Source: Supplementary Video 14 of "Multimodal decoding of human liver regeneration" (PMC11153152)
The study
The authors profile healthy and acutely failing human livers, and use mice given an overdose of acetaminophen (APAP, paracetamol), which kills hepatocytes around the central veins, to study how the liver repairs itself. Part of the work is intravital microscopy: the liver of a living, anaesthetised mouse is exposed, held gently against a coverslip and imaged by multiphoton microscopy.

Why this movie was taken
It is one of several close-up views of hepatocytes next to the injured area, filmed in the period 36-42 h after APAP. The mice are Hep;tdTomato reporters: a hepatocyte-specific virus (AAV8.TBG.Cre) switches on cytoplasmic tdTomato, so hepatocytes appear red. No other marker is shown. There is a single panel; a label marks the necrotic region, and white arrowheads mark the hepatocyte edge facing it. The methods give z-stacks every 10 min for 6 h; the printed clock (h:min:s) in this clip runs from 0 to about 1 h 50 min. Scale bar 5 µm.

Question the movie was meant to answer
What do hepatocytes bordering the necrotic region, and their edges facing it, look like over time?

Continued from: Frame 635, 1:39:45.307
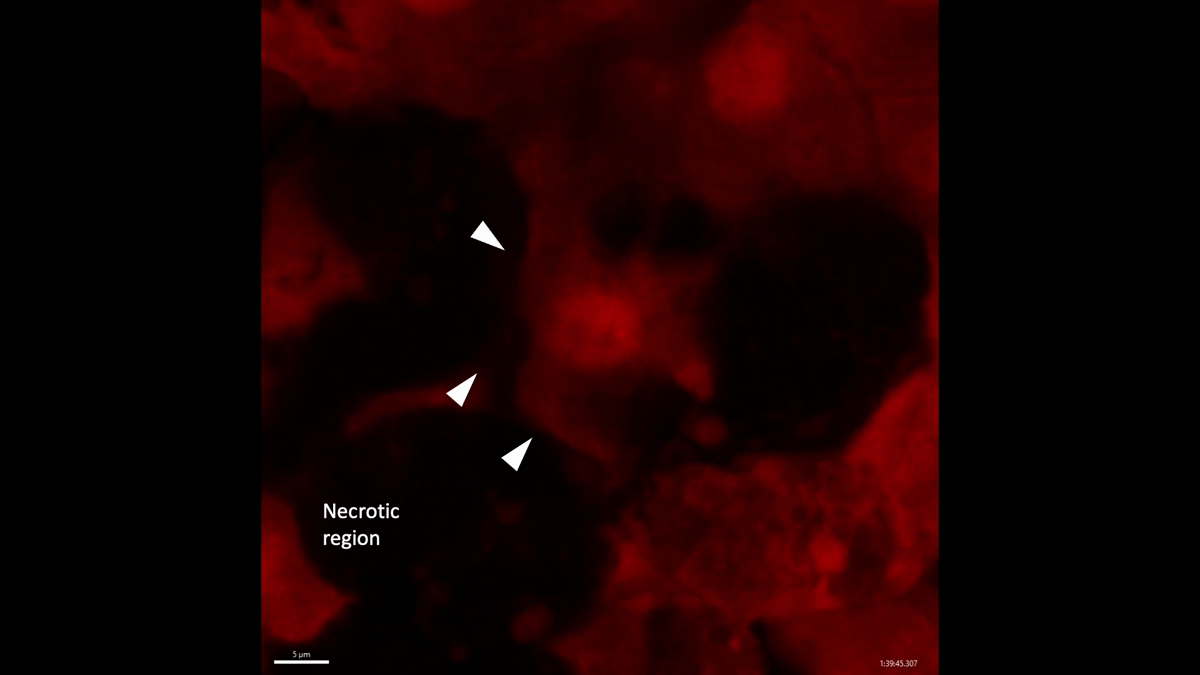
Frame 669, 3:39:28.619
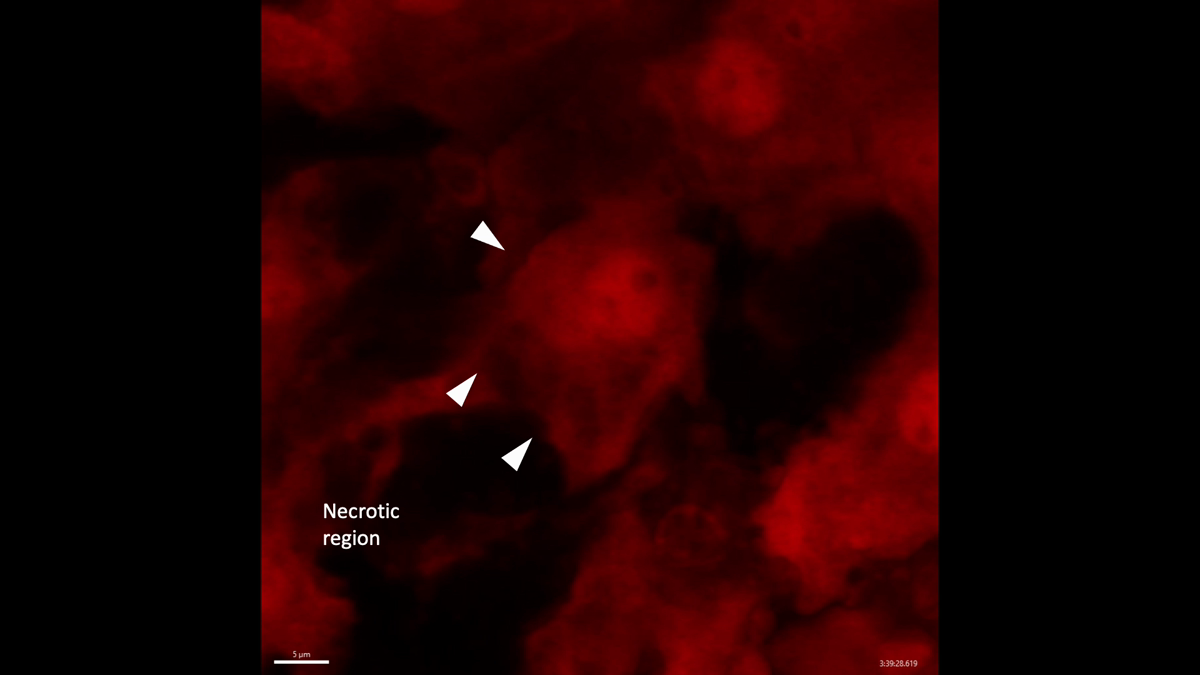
The failing lower hepatocyte probably does not show its own nucleus in the rimmed body. That body is clear at 3:00 beneath a bright crescent, and at 3:40 it lies in almost the same place, within the rounded compartment the cell showed at 2:10. At about 7 µm it matches the upper neighbour's nucleus in size, but that nucleus is nearly twice as bright as its cytoplasm, whereas this body's interior is no brighter than its surroundings and only its rim stands out. In the study's film of hepatocytes dying at 24 h, nuclei stay bright even after the cytoplasm has emptied. A vacuolated fragment or debris-laden phagocyte therefore fits better; a nucleus that has lost its tdTomato remains possible without a DNA marker.

I also said the strand beside the bright hepatocyte probably broke up by 3:10. An elongated body with a hollow tip lies there again at 3:30, so the strand more likely left and re-entered the plane, or a new process formed. It and the round body at the marked cell's tip fade together by 3:40, favouring depth drift. The bright front, meanwhile, ends only about 3 µm beyond its 2:50 position. This is replayed footage.

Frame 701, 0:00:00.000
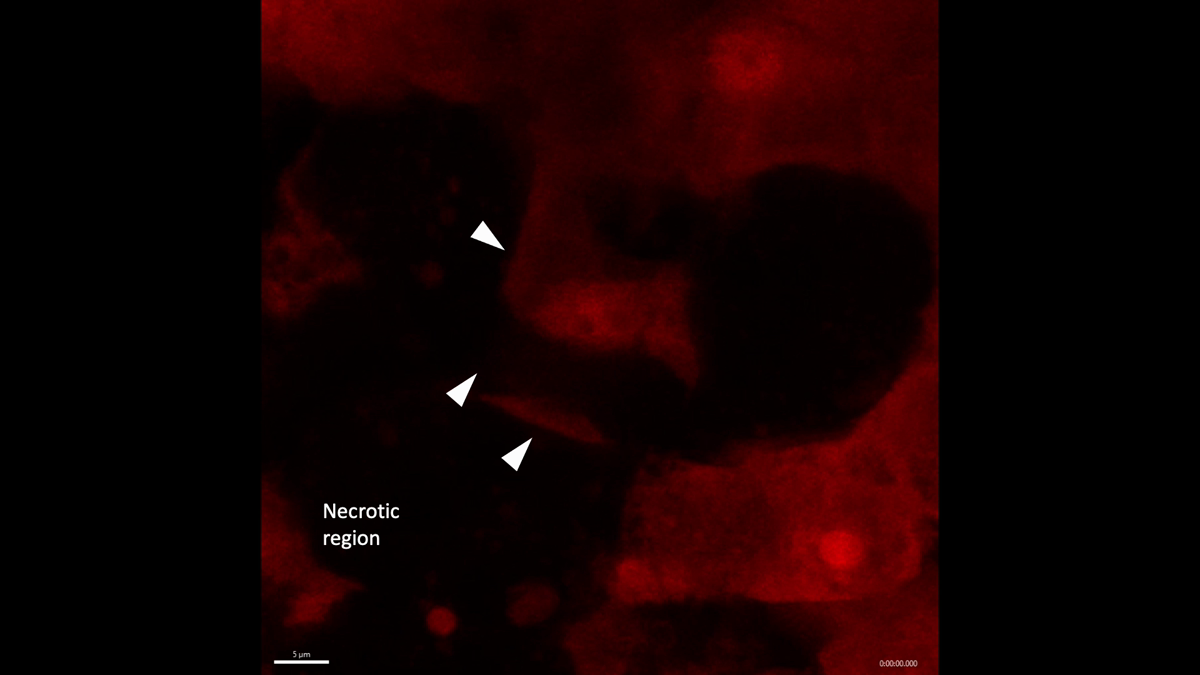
The rimmed body beside the bright hepatocyte probably sits in a shrinking pocket. At 3:49 a dark halo partly surrounds it and a tdTomato-positive crescent lines its side toward that hepatocyte. By 4:19-4:29 labelled lobes press against it from below, and the lens-shaped gap remains on its far side through 5:09. That gap is probably what is left of the halo after neighbouring cytoplasm fills the rest, although focal change could contribute.

Cytoplasm next to the necrotic region holds two round voids, about 3 and 4-5 µm wide, recognisable from 4:19 to 5:09. Their persistence suits lipid droplets or vacuoles; fat accumulates transiently in hepatocytes regenerating after partial hepatectomy (PMC6237840).

Between the marked cell and its upper neighbour, a dim oval compartment roughly 15 µm long gains an outline by 4:29 and softens by 5:09. It may be a hepatocyte low in tdTomato or a vascular space. Zero again restarts the clip.

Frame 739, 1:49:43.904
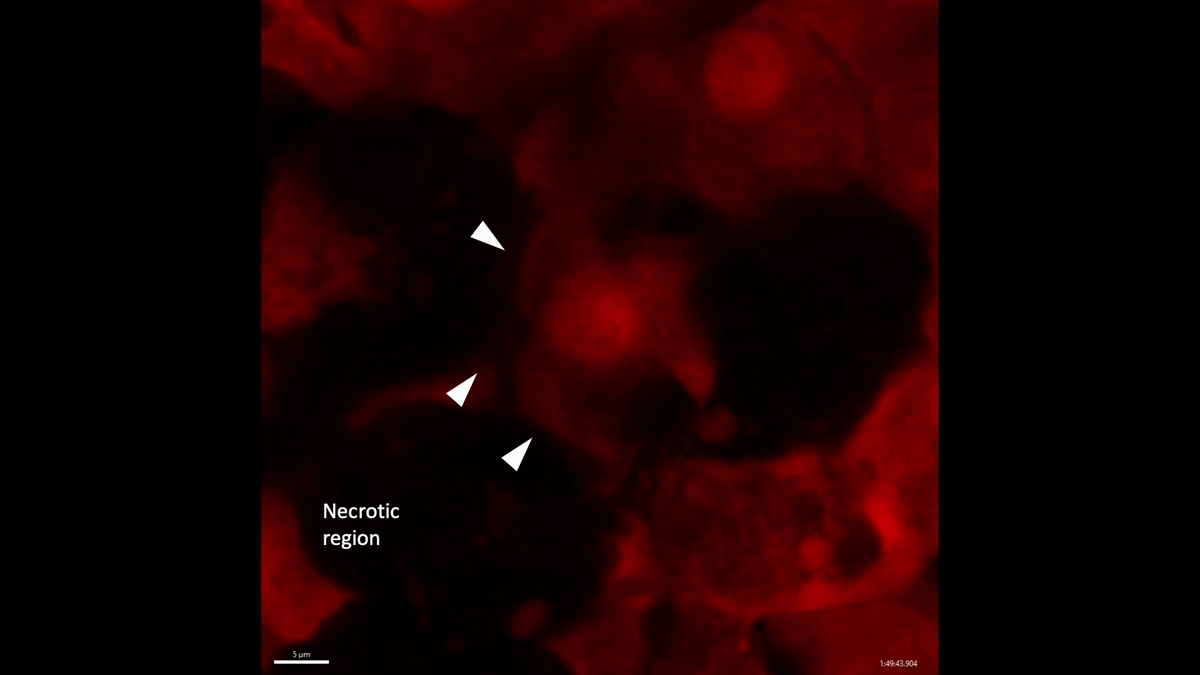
The border hepatocytes make their most convincing local change between 1:40 and 1:50. Beside the lower hepatocyte's small bright body, the diffuse clear space rounds into a void, and patchy tdTomato-positive cytoplasm gathers into a bright cap on its far side. The nuclei of the marked cell and upper neighbour change little in those ten minutes, so this is probably real remodelling, such as a vacuole rounding under pressure or a neighbour pressing round it.

The larger changes are less secure. Between 1:10 and 1:40 the marked cell's nucleus emerges, the process brightens and the lower cell's bright body shrinks, a synchrony across separate cells that suggests a depth shift. The gap between strip and marked cell holds faint label from the start and brightens about fourfold by 1:40; the strip dims to 1:10, then recovers as the rim of this filled part. One cell whose thin margin thickens or comes into the plane would explain this as well as a cell spreading across empty space.

A thin dark cleft crosses the marked cell's inner end from 0:10 to about 1:20, perhaps a cell border or membrane fold. This is replayed footage.

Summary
APAP kills pericentral hepatocytes, and survivors must restore mass and close the gap. Here surviving hepatocytes keep cytosolic tdTomato while the necrotic region is largely unlabelled. The clip runs to about 5:19 and then repeats, so every return to zero is a replay.

From 0:00 to 1:50 the marked hepatocyte's upper edge draws back by 1–2 µm, faint cytoplasm below it brightens, a 13 µm process appears in the necrotic region, and the lower hepatocyte becomes mottled around a shrinking bright body. From 2:00 to 3:40 the bright hepatocyte beside it pushes, withdraws and reforms a lobed front, gaining 6–8 µm where the mottled cell had been. By 3:40 vacuolated cytoplasm occupies much of the dark border, and the marked cell has a rounded upper body and tapered base; the base later merges in outline with cytoplasm beside it. By 5:09 the bright front is straighter, and the large dark space has roughly halved.

Actin protrusion and cortical tension probably drive the reshaping. Nuclei in separate cells sharpen together, however, so depth shift probably contributes. It is unlikely to explain everything: in the study's wider view of the same site, the unlabelled area falls by about two-thirds while many distant nuclei stay in view.

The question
The movie answers this partly. Border hepatocytes are not static: their edges change between smooth, tapered and lobed within tens of minutes, while the marked cell largely holds its place. At 0:00 that cell faces dark space, with a thin strip below that is probably its own lower margin; from 1:20 a process lies in the necrotic region, but a dark seam separates it from the marked cell, so it probably belongs to another hepatocyte. At 3:40 labelled cytoplasm borders much of the former gap. This fits spreading into the injury, and the authors describe ruffling and lamellipodia in sibling close-ups, but this view does not show whole-cell migration of the marked cell. With one optical section and no membrane marker, I cannot cleanly separate advance from cells entering focus.

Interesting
1. The lower hepatocyte becomes mottled by 1:40 and a bright neighbour later occupies part of its place. Survivors may replace or engulf failing cells during repair. Its cytoplasm keeps most of its tdTomato to 3:40, unlike hepatocytes filmed dying at 24 h, which empty while their nuclei stay bright, so classic necrosis is not shown here. Confidence is low to moderate, since this cell may persist at another depth. Full z-stacks with membrane, DNA and death dyes would tell.

2. A rounded void, 4–5 µm wide, and bright cap form between 1:40 and 1:50, and a rimmed body, about 7 µm wide, lies nearby at 3:00–3:40. The void could be a vacuole or shrinking intercellular space; the body, no brighter inside than its surroundings, is more likely a vacuolated fragment or debris-laden phagocyte than a nucleus. That they changed is fairly secure; their identities are not. Label macrophages, neutrophils and DNA, then deplete phagocytes.

3. Border cytoplasm is vacuolated, and a rounded dark space, about 15 µm long, persists from 3:40 to 5:09 while the wider wound shrinks. The vacuoles may be lipid, and a corpse or fluid may hold the space open. Confidence is moderate for the structures and low for their contents. Lipid dye, perfused dextran and electron microscopy of the same site could identify them.

